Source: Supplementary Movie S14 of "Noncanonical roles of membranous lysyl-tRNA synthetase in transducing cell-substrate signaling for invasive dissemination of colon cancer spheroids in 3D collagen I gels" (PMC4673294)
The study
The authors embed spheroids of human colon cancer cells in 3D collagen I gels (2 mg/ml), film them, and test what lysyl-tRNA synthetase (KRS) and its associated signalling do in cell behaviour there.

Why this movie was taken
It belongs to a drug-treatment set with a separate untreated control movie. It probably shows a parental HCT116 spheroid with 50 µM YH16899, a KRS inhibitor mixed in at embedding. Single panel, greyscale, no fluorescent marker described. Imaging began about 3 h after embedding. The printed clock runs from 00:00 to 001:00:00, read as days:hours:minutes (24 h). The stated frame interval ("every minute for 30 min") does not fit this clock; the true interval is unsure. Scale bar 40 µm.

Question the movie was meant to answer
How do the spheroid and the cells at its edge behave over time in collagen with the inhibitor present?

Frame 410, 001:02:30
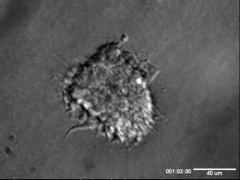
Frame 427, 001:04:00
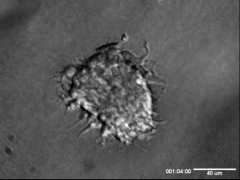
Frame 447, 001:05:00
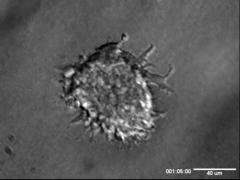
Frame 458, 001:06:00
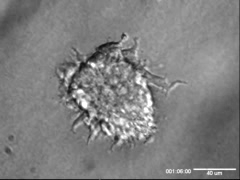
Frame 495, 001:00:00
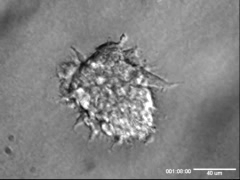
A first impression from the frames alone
A cell-sized lobed body sits outside the cluster border for about 5 h and may be the first cell edging out. Seen: a bright rounded lobe is present outside a dark boundary at 27:30. It remains in nearly the same place through 29:30, then becomes part of a lobed area roughly 20 µm across that lasts to the end. It occupies the site where a broad-based process stood until 25:30. The notes read it as a bulge that was not sustained and state that no cell body follows. Its persistence, the dark boundary and its position after a long-lived process suggest instead that part of a cell body moved out behind an earlier anchor. Inference: a slow process-first, body-later attempt. Alternatives are a neighbouring lobe coming into focus, clustered blebs or a folded lamella. The final two hours add little, because remodelling slowed everywhere.

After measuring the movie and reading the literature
A lobe lingers at a tumour cluster's edge
In one drug-treated clump of colon cancer cells, a rounded lobe really does sit outside the clump's edge late in the film, but it hardly moves, a similar bulge had already come and gone there, and part of its apparent stability coincides with a change in the recording, so the film does not show a cell starting to leave.

The test that would settle this, a nuclear or membrane label in depth, cannot be run on a single greyscale plane. What follows concerns one lobe in one spheroid.

A small cluster of colon cancer cells, given a KRS inhibitor, is filmed in collagen for 32 h. The first reader noticed a rounded lobe outside its upper-left border over the last five hours and suggested it could be the first cell edging out.

The lobe is real. It is a bright dome beyond a dark valley at 27:30-29:30, then a lobed patch about 20 um along the border to the end. Drift and gross refocus do not explain it.

Three corrections matter. First, it is not new. A bulb with a similar bright core sat there at 24:00-25:30 as the base of a long process, gave way to thin spikes at 26:00, and was back by 27:00. Second, it hardly moves: the core shifts about 2 um, the border behind it does not draw back, and this sector reached farther out at 25:30. Third, five hours is really about three. At 30:00 the image brightens and the field nearly freezes; the last two nominal hours change less than any half-hour in the preceding fifteen hours, and the control and U0126 movies end the same way.

Some measurements go the other way. The bright core grows by about 40% after 28:00, and the outward gain here, 3.5 um, is second of 15 sectors. Lasting bulges are nevertheless common: 5 of the 14 other sectors had runs of at least 5 h, though that test partly counts cluster spreading.

In the one exit examined, in the untreated movie, a process is followed within about an hour by a whole body 15-18 um wide, and later by several cells moving off about 30 um. The lobe is smaller, shows no nucleus and does not travel. Bulbs also swell and shorten on the lower-left flank, twice. Rounded marginal bodies appear in all five other movies opened; cells left in two.

Ordinary remodelling by an attached edge cell is likeliest (65%). A stalled partial exit (15%) or a neighbour turning into the plane (12%) remains open; fixed treated spheroids do have rounded nucleated cells at the margin. Cause and drug effect are untested.

The paper prints the lobe, unlabelled, in the last panel of Fig 4A and scores 2 of 26 treated spheroids as disseminating. Protrusion-first edge behaviour is already described for colorectal spheroids. Interest is low; the useful by-product is the warning about the last two hours of the three HCT116 movies behind Fig 4A.

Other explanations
1. Part of a cell body moved out and stalled (reader's idea): about 15%. For: process then lobe at one site, an order that occurs in S12; late core growth and outward gain; the fixed YH16899 spheroid in Fig 4E has rounded nucleated cells at its margin. Against: the bulb predates the loss of the process; gone at 26:00; about 2 um of travel; smaller than a whole cell; no nucleus visible.
2. A neighbouring or deeper edge cell rotating or squeezing into the plane: about 12%. For: the cluster spreads (5,490 to 7,390 um2) and its interior rearranges (correlation about 0.7). Against: debris focus steady. One plane cannot exclude it.
3. Clustered blebs: about 7%. For: round profile, lobed texture. Against: hours-long occupancy, while single blebs last minutes (general knowledge); repeated blebbing is unresolved at 30-min sampling.
4. Pure optical effect: about 1%.
Overlay: the 30:00-32:00 stability is an acquisition or chamber effect (image spacing, lamp or cooling not separable).

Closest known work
Nearest: PMC4673294 (source, opened): same spheroid printed in Fig 4A, scored within a non-disseminating treatment; S12 and Fig S4 show the real exit in untreated cells. Left as new: only the timing of one unremarked lobe, and the warning about the last 2 h.
PMC11053316 (opened, passages): colorectal spheroids in collagen I; leader cells put out finger-like protrusions before moving from the edge. Same: protrusion-first edge behaviour. Differs: APC and actin nucleators; no standing lobe noted in the passages read.
PMC11078555 (opened, passages): surface tension against traction decides escape from spheroids. Differs: breast lines and explants on top of collagen.
PMC4872792 (erratum; listed in search, not opened).

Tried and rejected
First call failed on an import. A fixed change threshold over-counted distinct images in S12, so its 1.00 correlations are duplicates. The outward-extent mask failed at 26:00 (89.9 um) and, unopened, at 21:00-21:30; those values were ignored. S16 correlations (about 0.95) are at another magnification and were not compared. Drift and gross refocus were tested as causes of the lobe and rejected. The 15-sector persistence test was tried as a rarity test: it shows long bulges are common but its baseline lags growth, and on outward gain the lobe sector ranks high. The top-pole body, about cell-sized outside a dark border from about 8 to 19 h without leaving, shows such a body need not be escaping.

